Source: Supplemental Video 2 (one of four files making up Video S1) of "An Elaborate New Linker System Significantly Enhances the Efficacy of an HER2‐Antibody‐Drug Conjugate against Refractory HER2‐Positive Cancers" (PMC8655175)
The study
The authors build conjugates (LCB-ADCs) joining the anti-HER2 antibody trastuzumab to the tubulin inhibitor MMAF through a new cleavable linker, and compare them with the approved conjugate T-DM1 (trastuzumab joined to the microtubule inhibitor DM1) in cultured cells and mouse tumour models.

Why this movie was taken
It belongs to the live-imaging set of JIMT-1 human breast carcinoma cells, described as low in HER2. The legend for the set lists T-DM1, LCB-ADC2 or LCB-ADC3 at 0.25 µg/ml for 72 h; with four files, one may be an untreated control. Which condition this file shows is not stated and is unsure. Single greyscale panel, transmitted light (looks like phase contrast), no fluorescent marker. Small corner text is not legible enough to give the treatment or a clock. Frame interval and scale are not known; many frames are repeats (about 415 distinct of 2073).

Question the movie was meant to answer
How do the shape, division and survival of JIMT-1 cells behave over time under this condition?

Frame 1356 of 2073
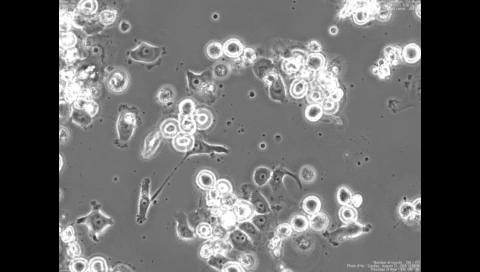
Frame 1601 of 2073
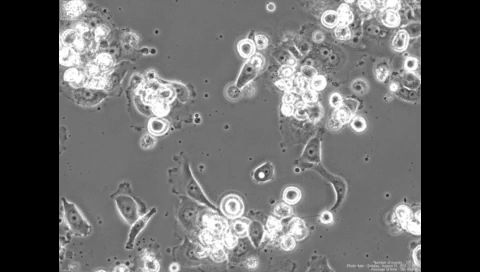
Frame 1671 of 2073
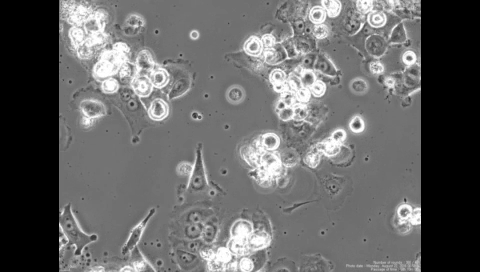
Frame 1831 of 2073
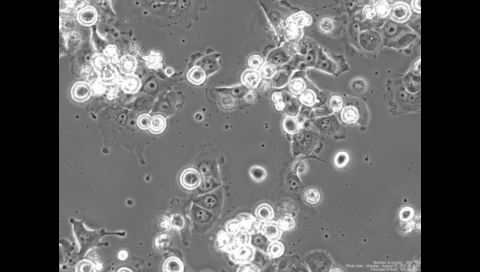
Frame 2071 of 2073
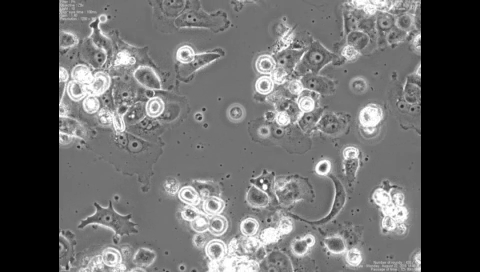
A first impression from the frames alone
A smooth, low-contrast round cell seems to sit inside the outline of a spread island for about 14 h: candidate cell-in-cell. Seen: from frame 1657 to the end, a disc with a thin smooth border and almost none of the bright halo of the arrested cells stays among the flat cells and moves with the island. Similar low-halo spheres lie within flat-cell outlines in the lower island (frames 1952 and 2011) and in the spread cell below the central island (frame 2011). The notes treat round cells only as arrested, carried or dead. Known: mitotic rounding and weak adhesion have been linked to entosis in other epithelial and breast cancer cells. Inference: some arrested cells may be engulfed by spread survivors, a fate that would hide them from counts and could feed the survivors. A round cell lying under or wedged between flat cells remains possible.

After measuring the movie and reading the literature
Rounded cancer cell may be swallowed by neighbour
In a film of breast cancer cells that stop dividing and die, one bright rounded cell loses its halo within about half an hour and then stays for about 14 hours as a smooth ball inside the outline of a flat neighbour, which may be one cell swallowing another but cannot be proved without depth information.

Whether one cell is truly inside another cannot be tested here: the films have one focal plane and no membrane label. Of the three places the first reader named, one holds up.

The film shows JIMT-1 breast cancer cells that arrest as bright round cells, then clump and die while some flat cells survive. In the upper-right island a bright, haloed round cell rests at the edge, blebs briefly at frame 1597, rounds again, and between 1633 and 1649, about half an hour, loses its halo. Its rim falls from about 135 grey levels above background to mostly 33-59, while haloed neighbours in the same frames stay bright, so focus drift is not the cause. The disc is therefore a whole cell, not a nucleus or an empty vacuole. It stays a circle 20-25 um across for nearly 15 h and travels with the island. Flat-cell lamella shows beyond it, an adjacent nucleus curves around it, and a bright vacuole-like spot comes and goes inside. These features suggest a cell-in-cell structure.

Several results point the other way. At 1653-1669 the disc has corners and touches the free edge, as a re-attaching cell would. It shows no clear death or digestion by the end. Low halo is not specific: my detector flagged as many objects in the confluent films. I put engulfment and simple wedging at about 45% each.

The other two examples fail. The lower-island sphere is a flat cell that rounds up over its neighbour and later stands as a haloed round cell. The central one is a nucleated cell in a pocket that spreads out free. The other arresting film gave no convincing case in the frames viewed; its best candidate was a single flat cell. By contrast, a confluent film without mass arrest shows two clear nucleated discs pressed against neighbouring nuclei for hours. So such figures in this line do not need arrest, and no drug effect was measured. Nothing here shows that survivors are fed or that counts are biased.

The passages and figures of the paper that cover this experiment report arrest and death only. The process is known: Durgan and colleagues showed that mitosis drives entosis in adherent cells, and that taxol and nocodazole raise it, with taxol doing so in MCF7 breast cancer cells. I found no direct report for HER2 conjugates or JIMT-1. What remains new is at most one unlabelled event in a new cell line and drug class. Optical sections with membrane labels and a ROCK inhibitor would settle it.

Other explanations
1. The cell left arrest (slippage), re-attached and lies wedged under or beside flat cells, about 45%, as likely as the leading reading. For: blebbing at 1597, flattening at 1641-1649, corners at 1653-1669; flat neighbours would also explain the low halo. Against: it returns to a smooth circle and never spreads in about 14 h, and a nucleus curves around it.
2. The round cell sits on top of a flat cell, about 8%. For: this is what happens in the lower island, where the halo was also weaker for a time. Against: the rim here stays low for about 14 h, and a corpse crosses the disc image without displacing it.
3. One large nucleus or a host vacuole, about 2%. Against: the disc forms directly from a whole round cell.
4. Focus drift or splice artefact: rejected, since neighbouring haloed cells in the same frames stay bright.

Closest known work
Nearest, opened in passages: PMC5505699, Durgan et al. 2017 eLife. Mitosis drives entosis in adherent cells; MCF7 breast cells do it constitutively; taxol, nocodazole and STLC increase mitotic rounding and cell-in-cell formation, and taxol does so in MCF7 culture and xenografts. Same: adherent breast cancer cells, a mitotic block, a round cell meeting a flat neighbour. Differs: JIMT-1, an MMAF antibody conjugate (inferred), one unlabelled event. Left as new: only the cell line and drug class, and only if the event is real entosis.
PMC9632905 (abstract only): senescent tumour cells engulf neighbours after chemotherapy; a different route, but it covers the 'survivor feeds' idea.
PMC10669708 (abstract opening only): therapy-induced senescent cells digest neighbours in a large vacuole.
PMC10095369 (abstract only): entotic figures in breast tumours against HER2 and other markers.
Searches for JIMT-1, T-DM1 or auristatin conjugates with entosis returned no direct match.

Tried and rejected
A ring detector with a contrast filter found the target disc in 7 of 7 control frames but also flagged 7-36 objects per frame in all four movies, including ordinary flat cells, so it gives no usable count and no treated-versus-control comparison. The two extra examples in the lower field were followed and dropped. A candidate in Video 3 (frames 1521-2069) is one flat cell with a raised cell body and a corpse beside it. A nuclear origin for the disc was rejected by tracing back to a whole round cell.

